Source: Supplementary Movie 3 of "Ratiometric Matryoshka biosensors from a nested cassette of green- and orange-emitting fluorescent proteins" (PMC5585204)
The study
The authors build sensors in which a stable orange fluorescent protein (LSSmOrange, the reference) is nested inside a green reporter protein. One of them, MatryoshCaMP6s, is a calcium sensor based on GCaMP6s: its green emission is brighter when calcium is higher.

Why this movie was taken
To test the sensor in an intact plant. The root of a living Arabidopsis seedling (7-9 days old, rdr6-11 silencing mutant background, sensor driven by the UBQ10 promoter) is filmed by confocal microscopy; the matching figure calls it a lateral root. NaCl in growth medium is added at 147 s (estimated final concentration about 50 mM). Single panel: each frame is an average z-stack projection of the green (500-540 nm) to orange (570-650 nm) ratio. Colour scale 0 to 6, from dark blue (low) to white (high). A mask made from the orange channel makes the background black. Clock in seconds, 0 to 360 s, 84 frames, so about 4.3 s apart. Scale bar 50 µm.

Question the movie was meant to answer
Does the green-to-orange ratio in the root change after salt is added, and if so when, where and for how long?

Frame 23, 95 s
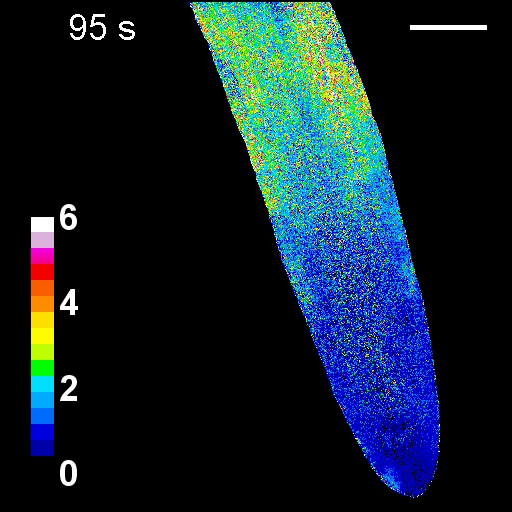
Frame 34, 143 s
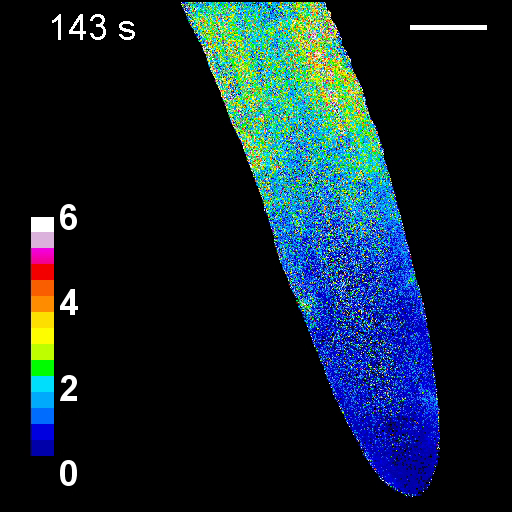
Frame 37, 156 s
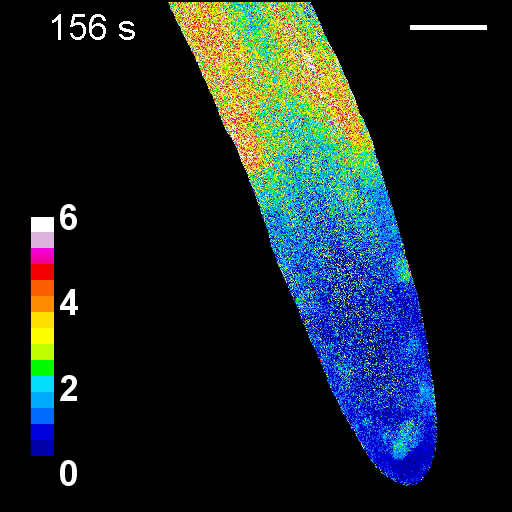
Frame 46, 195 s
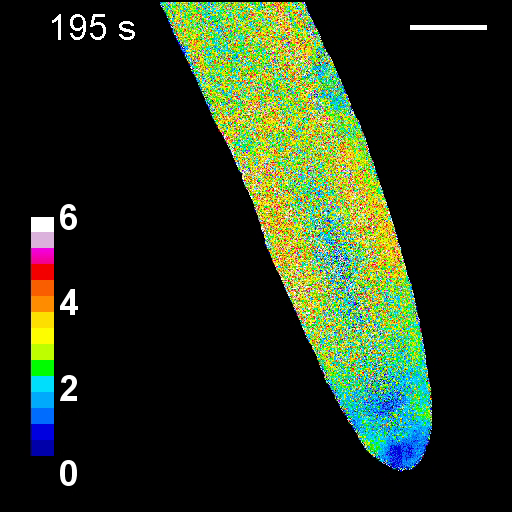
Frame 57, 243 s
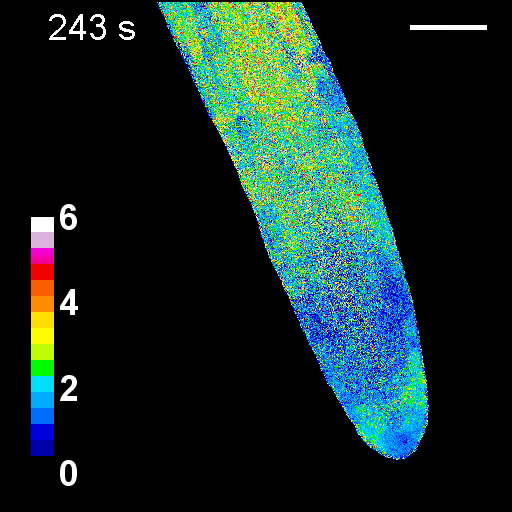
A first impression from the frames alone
The response starts at two separate sites and the two rises converge, with the tip site starting as scattered cells. The frames show the older flanks surging by 151 s while the tip is still low. At 156 s a patchy cluster lights up where the cap meets the meristem, with low tissue between it and the older surge. By 160 s the cluster has become a band across the root, and by 173 s it has run shootward along the flanks to meet the older surge. A single front, or uniform salt arrival, would not give two foci and opposite directions. Inference: the cap-meristem border may be an independent salt, osmotic or mechanical sensor that starts a cell-to-cell relay. Uneven salt arrival or regional differences in latency could give the same order.

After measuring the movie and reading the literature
Salt calcium signal starts at both root ends
In the one lateral root filmed, calcium rose first in the older tissue and a few seconds later just behind the root cap, and the two rises closed in on the meristem between them; brightfield images show that those two regions also began to shrink before the meristem did.

Untested first: no mock addition, sorbitol, tracer, second root or cap removal is available, so the cause of the pattern cannot be shown here. What follows concerns one root of one.

The first reader's description holds. After salt, the older flanks reach half-rise at about 151-152 s. A separate patch appears near the cap-meristem border, 15-45 µm behind the apex, at 156-158 s, while the tissue between is low. In 12 of 12 lengthwise strips both ends rise before the middle, which comes last, about 150 µm from the apex at 170-178 s. Apparent speeds are 6.5-8 µm/s shootward and 3.4-5.6 µm/s tipward. The tip start is mainly one patch of 725 px; before salt the same rule never finds more than 106 px. Raw green shows it too and orange is nearly flat. The ratio movie overstates a silent apex: its green rises several-fold by about 161 s.

Why two sites? Texture tracking in brightfield shows the root beginning to shorten at 143-144 s at both ends, but only at 159-166 s in mid-meristem. Shrinkage precedes calcium in 25 of 27 overlapping windows, and in ten separate segments their order agrees (Spearman 0.88-0.92). This speaks against one salt front running down the root and offers a simpler reason for the tip site than a dedicated sensor: it lies where the tissue shrinks strongly.

Several results limit that inference. The tip shrinks most and as early as the older end, yet its calcium comes with a longer lag. In two windows near 201-212 µm calcium came first. Position along the root alone predicts calcium order at 0.82; strain adds a partial correlation of 0.60-0.70, and 2-3 of 20 shifted or mirrored profiles match as well. Sharpness at the older end falls, so tilt may add to its shortening; at the tip it does not change. Orange tracking failed in the meristem. Touch from the sideways shift, seen mostly at the older end, could explain the shorter lag there. Relay through the meristem and successive local responses remain unseparated.

The source paper prints field averages and three time points (Fig. 3; Supplementary Fig. 7). PMC9871814 already describes a root-cap start in these data and salt waves of similar speed from either end, including a case with both regions active. What remains new is the older-first, converging order in this root and its match to tissue shrinkage.

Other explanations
1. One salt front running down from the older end. Against: both ends contract within about one frame of each other and the middle is last. About 5%.
2. Uneven liquid arrival, calcium following salt. For: manual delivery under a coverslip, sideways shift mostly at the older end at frame 35, and a longer calcium lag at the tip. Late salt at the middle cannot be excluded without a tracer. About 20%.
3. Touch or bending by added fluid starts the older focus, osmotic stress the tip. For: about 6 px sideways displacement at the older end by 147 s, just before its rise; would explain the shorter lag there. Against: both flanks rise together. About 20%.
4. Cap-meristem border as a dedicated independent sensor that starts a cell-to-cell relay (first reader). For: separate focus, orderly 6.5-8 µm/s advance; PMC9871814 gives similar speeds after tip-only salt. Against: the border lies in the strongly shrinking zone, and contraction closes in the same order. Depth is unknown in z-projections. About 15%, overlapping with the main explanation.
5. Ratio, mask or drift artefact. Against: same pattern in raw green, flat orange, stable debris. Under 3%.
Mechanisms can act together, so the figures are not exclusive.

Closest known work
NEAREST, opened (long passages): PMC9871814, dual-flow RootChip, GCaMP3 primary roots, 100 mM NaCl. Same: tip salt starts at the columella and runs shootward at 5.9 µm/s; differentiation-zone salt runs tipward at 6.8 µm/s; one-sided differentiation-zone salt gave a burst in elongation/differentiation epidermis 'in addition to the root tip', then a tipward wave at 5.2 µm/s. It also describes the present study's data as starting in 'defined cells of the root cap' and travelling through lateral root cap, epidermis and cortex. Left as new: in this root the older tissue rises before the tip, the two rises meet in the meristem, and tissue shrinkage shows the same order.
PMC10286661 (passages): ATP gives apical then partly autonomous sub-apical rise; other stimulus, opposite order.
PMC7503278 (passages): cell-type lines; columella responds to NaCl only after minutes, which differs.
Choi et al. 2014: not opened, known only as cited in a check. PMC5584428: not in the collection, nothing drawn from it.

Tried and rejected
Artefact of ratio, mask or drift: rejected. Spontaneous flicker as the tip cluster: rejected, largest 106 px in frames 1-36 against 725 px. Single front: disfavoured. Tip defocus: not seen, but the older end does lose sharpness. Strain in orange: failed in the meristem (baseline sd up to 10.8%), implausibly large at the tip. Strain as the full explanation: weakened by the position control, shift null and unequal lags. Spearman p values from overlapping windows are not used. Scale-bar measurement failed once, repeated in a check.

